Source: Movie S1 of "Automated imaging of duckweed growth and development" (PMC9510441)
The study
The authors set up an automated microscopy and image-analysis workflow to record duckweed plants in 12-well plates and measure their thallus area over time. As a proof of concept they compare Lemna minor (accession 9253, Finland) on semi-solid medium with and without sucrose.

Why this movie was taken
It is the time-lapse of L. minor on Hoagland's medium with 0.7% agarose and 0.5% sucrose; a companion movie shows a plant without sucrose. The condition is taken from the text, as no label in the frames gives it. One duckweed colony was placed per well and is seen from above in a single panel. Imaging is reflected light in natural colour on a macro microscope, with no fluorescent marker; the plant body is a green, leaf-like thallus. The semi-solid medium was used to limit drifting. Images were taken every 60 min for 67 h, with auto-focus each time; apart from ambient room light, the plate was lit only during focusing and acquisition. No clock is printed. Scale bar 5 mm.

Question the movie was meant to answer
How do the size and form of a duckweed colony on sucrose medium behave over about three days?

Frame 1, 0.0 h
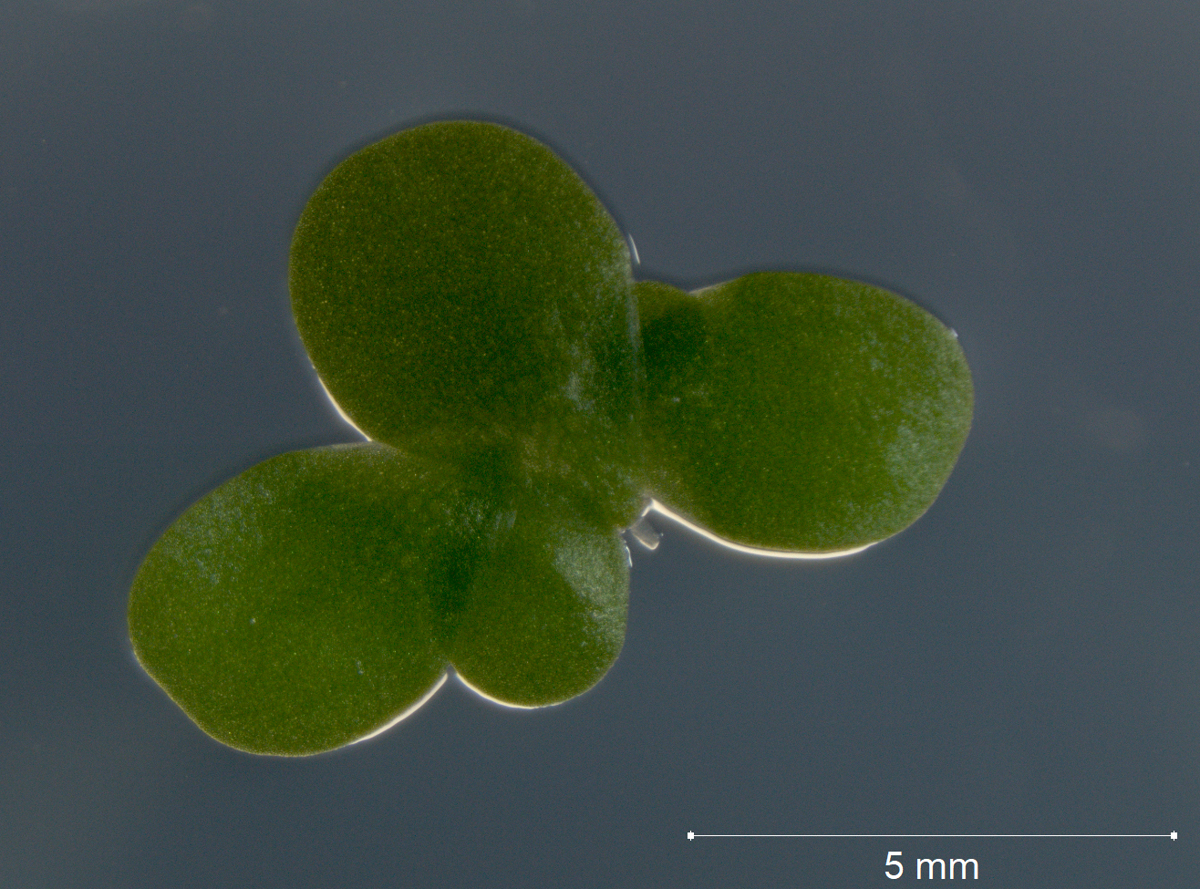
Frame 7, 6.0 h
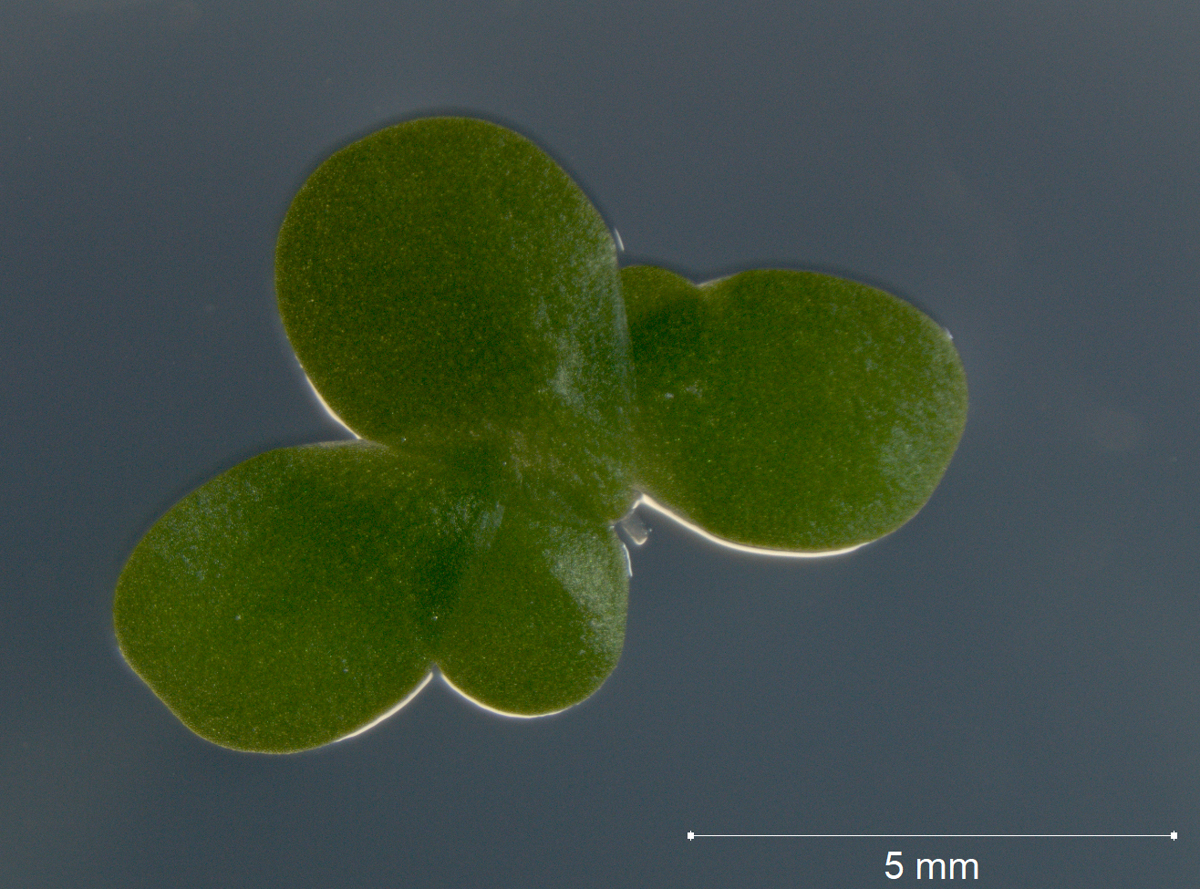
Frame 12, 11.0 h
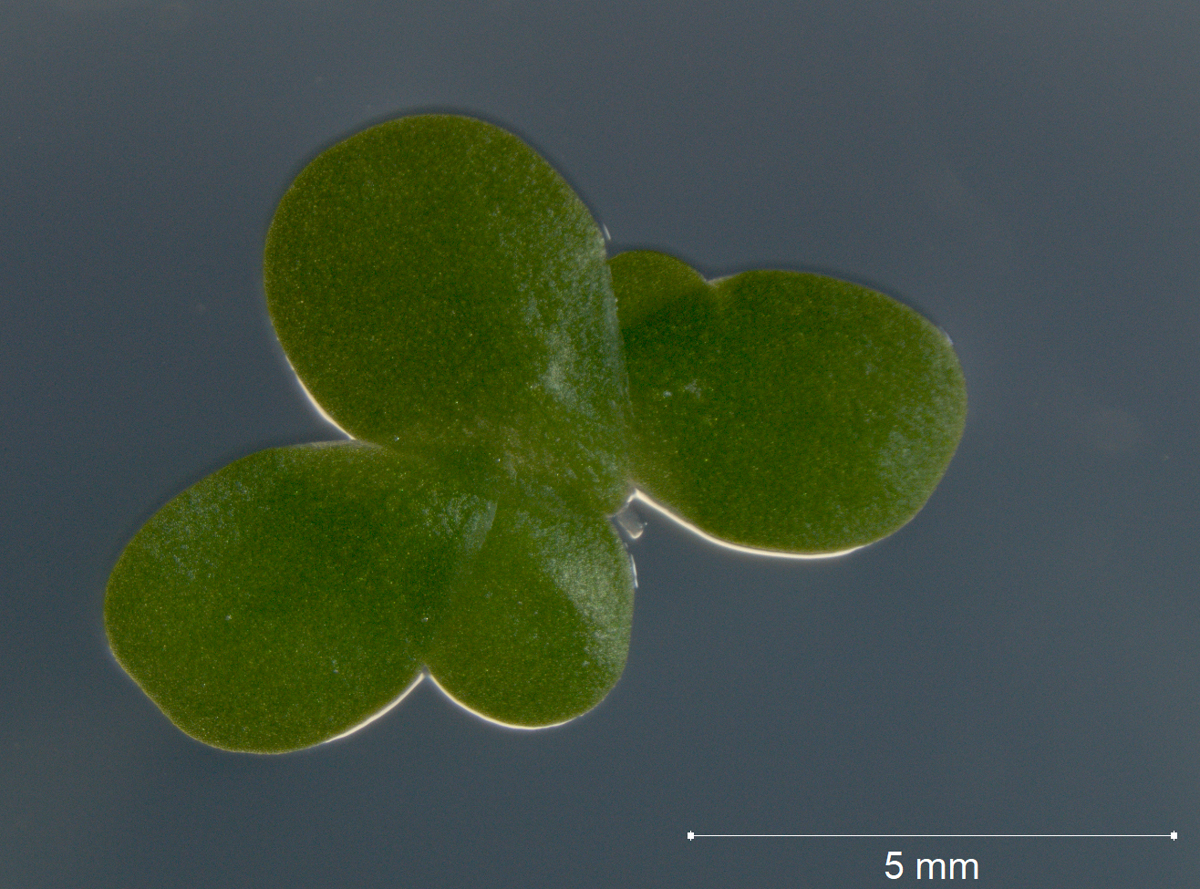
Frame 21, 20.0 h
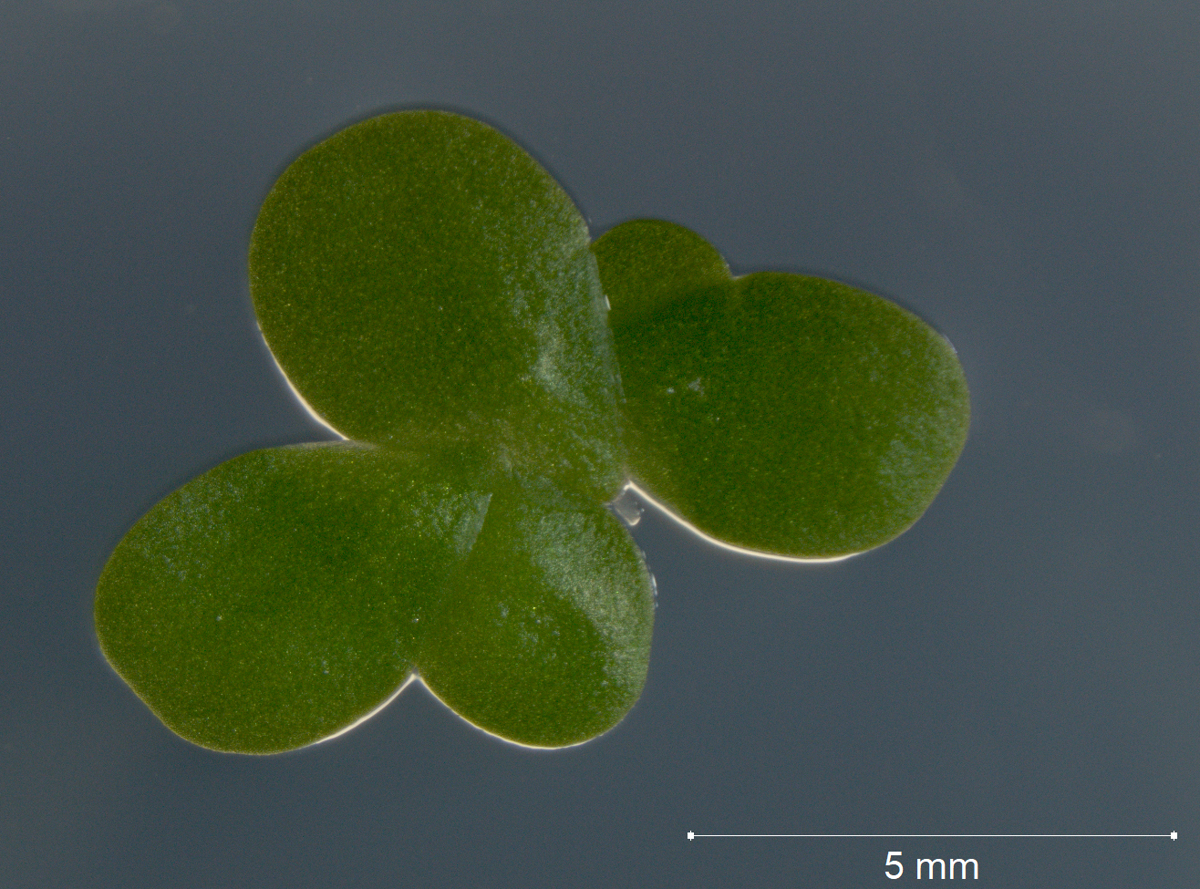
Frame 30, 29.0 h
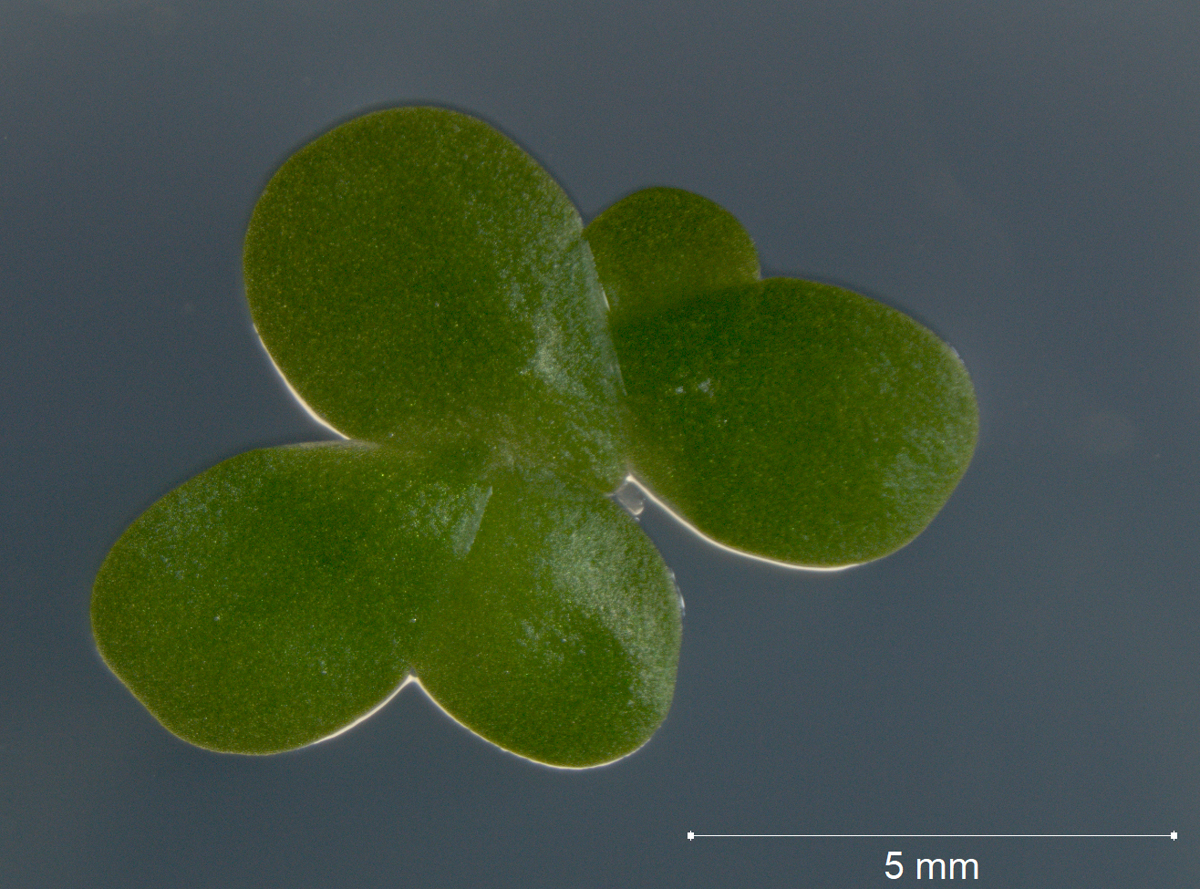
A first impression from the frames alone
All three parent fronds appear to share one handedness: first daughter from the left pouch, second from the right. Seen: looking from base to tip, both lateral fronds carry their first daughter on the left margin, and both later lobes (about 51 h and 60 h) appear on the right margin. The mother fits too: the lateral frond on her left has the more advanced daughter, so it is probably her older child. The colony is therefore rotationally repeating, not mirror-symmetric about the mother. The notes mention alternate pouch use but not this shared chirality. Inference: pouch order may be set by a heritable or mother-imposed asymmetry. Three fronds, one of them indirect, could agree by chance, and the image might be mirrored, which would change the sign but not the consistency.

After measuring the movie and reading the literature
Two sister duckweed fronds both budded left first
In one duckweed colony, both side fronds (2 of 2) carry their older daughter on the left and later show a lobe on the right, but two fronds can agree by chance, and a fixed budding side may be long known in duckweeds.

The claim that all three parent fronds share one handedness is only partly borne out: 2 of 3 can be scored directly, and the test of the late lobes' parentage that the movie allows came out against the first reader. 

A Lemna frond buds from two pouches beside its base. Looking from base to tip, the lateral fronds L and R each carry their only large daughter on the left (2 of 2). Because L and R come from opposite sides of the mother, the colony repeats by rotation. R's daughter is just emerging at the start, so it is probably R's first; L's was already out. The mother is weaker evidence. L's daughter is about 29 h ahead of R's, so L, on her left, is probably the older attached child, but earlier children may have detached. 

Two late lobes appear on the right margins of L and R (2 of 2). Lobe L darkens the tissue above it from about frame 48 and passes a previously flat margin near frame 55; lobe R shows by about frame 58. Their parent is unproven. They sit at the junctions with the mother and come about 5 h apart, not 29 h. Their rotational placement and the shadow under each lateral frond favour L and R, but buds of the mother remain possible (about 35%). 

The sucrose-free colony is compatible: its mother has the larger attached daughter on her left, and a later lobe lies on the left of that daughter. Neither call is secure, for the same reasons. Two fronds agree by chance 1 time in 2, and three 1 time in 4. 

What is seen is the side and time of emergence. Inheritance, control by the mother and any rule for the clone are untested here; they need many fronds of known birth, sections of both pouches and a known image orientation. Landmarks were scored once, not blind. 

The source paper reports only area, and none of its three figures or its text mentions side, although Figure 2 displays it. The nearest opened paper states that Lemna turionifera offspring detach alternately from right and left pockets; Spirodela has an illustrated right-first frond. What is left as new is small: a shared first side in two sister fronds. I recall that classical monographs describe left- and right-handed duckweeds, but could not check them. I rate it a possible new case of a known kind, of low to modest interest.

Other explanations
1. Chance agreement of fronds with variable order: about 35-40%. For: 2 of 2 has a chance of 1 in 2. Against: S2 is compatible, but not decisive. 
2. Late lobes are further daughters of M: about 35%. For: junction position; 5 h against 29 h; near-simultaneous pouches stated for Spirodela. Against: rotational placement and darkening seen under the lateral fronds. It would remove 'second from the right' and leave the sides of the older daughters. 
3. An earlier daughter was lost before the movie: about 15% for L or R, higher for the mothers (about even). For: colonies came from 2-week-old cultures and births precede frame 1. Against: for R, its visible daughter is only just emerging at frame 1. 
4. Packing or an external cue sets the side: under 10%. Against: L's daughter is on the M-base side, R's on the M-tip side. 
5. Mirrored export: changes the sign only; not testable from overlay text, and Figure 2 has the same orientation.

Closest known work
Nearest opened: PMC11479754 (passages), L. turionifera offspring detach alternately from right and left pockets. Same: two-sided alternation in Lemna. Left as possibly new: only that two sister fronds of L. minor 9253 have the same first visible side. 
PMC8542802 (passages): L. aequinoctialis daughters develop alternately in two pouches; no first side in those passages. 
PMC9254075 (passages): budding alternates at two lateral pockets; no handedness. 
PMC5817126 (passages): Spirodela figure labels first daughter from the right, second from the left; also says the pouches act almost simultaneously. 
PMC8704351, PMC7962950, PMC10255263, PMC13486108, PMC9003317, PMC8377843 keyword-searched: nothing on frond handedness returned. PMC8505876 not available. 
Recalled, not tested: classical monographs describe left- and right-handed duckweed fronds.

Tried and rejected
Measurements against or failing: (a) lobe lag about 5 h against sibling lag about 29 h goes against the stated parentage; (b) R-lobe automatic front unusable; (c) shadow maps cannot exclude a bud of M sliding under L or R; (d) the S2 line plot was made without drift tracking and its first 20 frames mostly show movement, so it is not used. 
Withdrawn from my earlier draft: five agreeing fronds and the 1-in-16 figure, because the two mothers may have shed earlier daughters and one S2 lobe is unassigned. 
Looked for a right-first frond in both movies and saw none. Ten searches found no open paper on frond handedness.

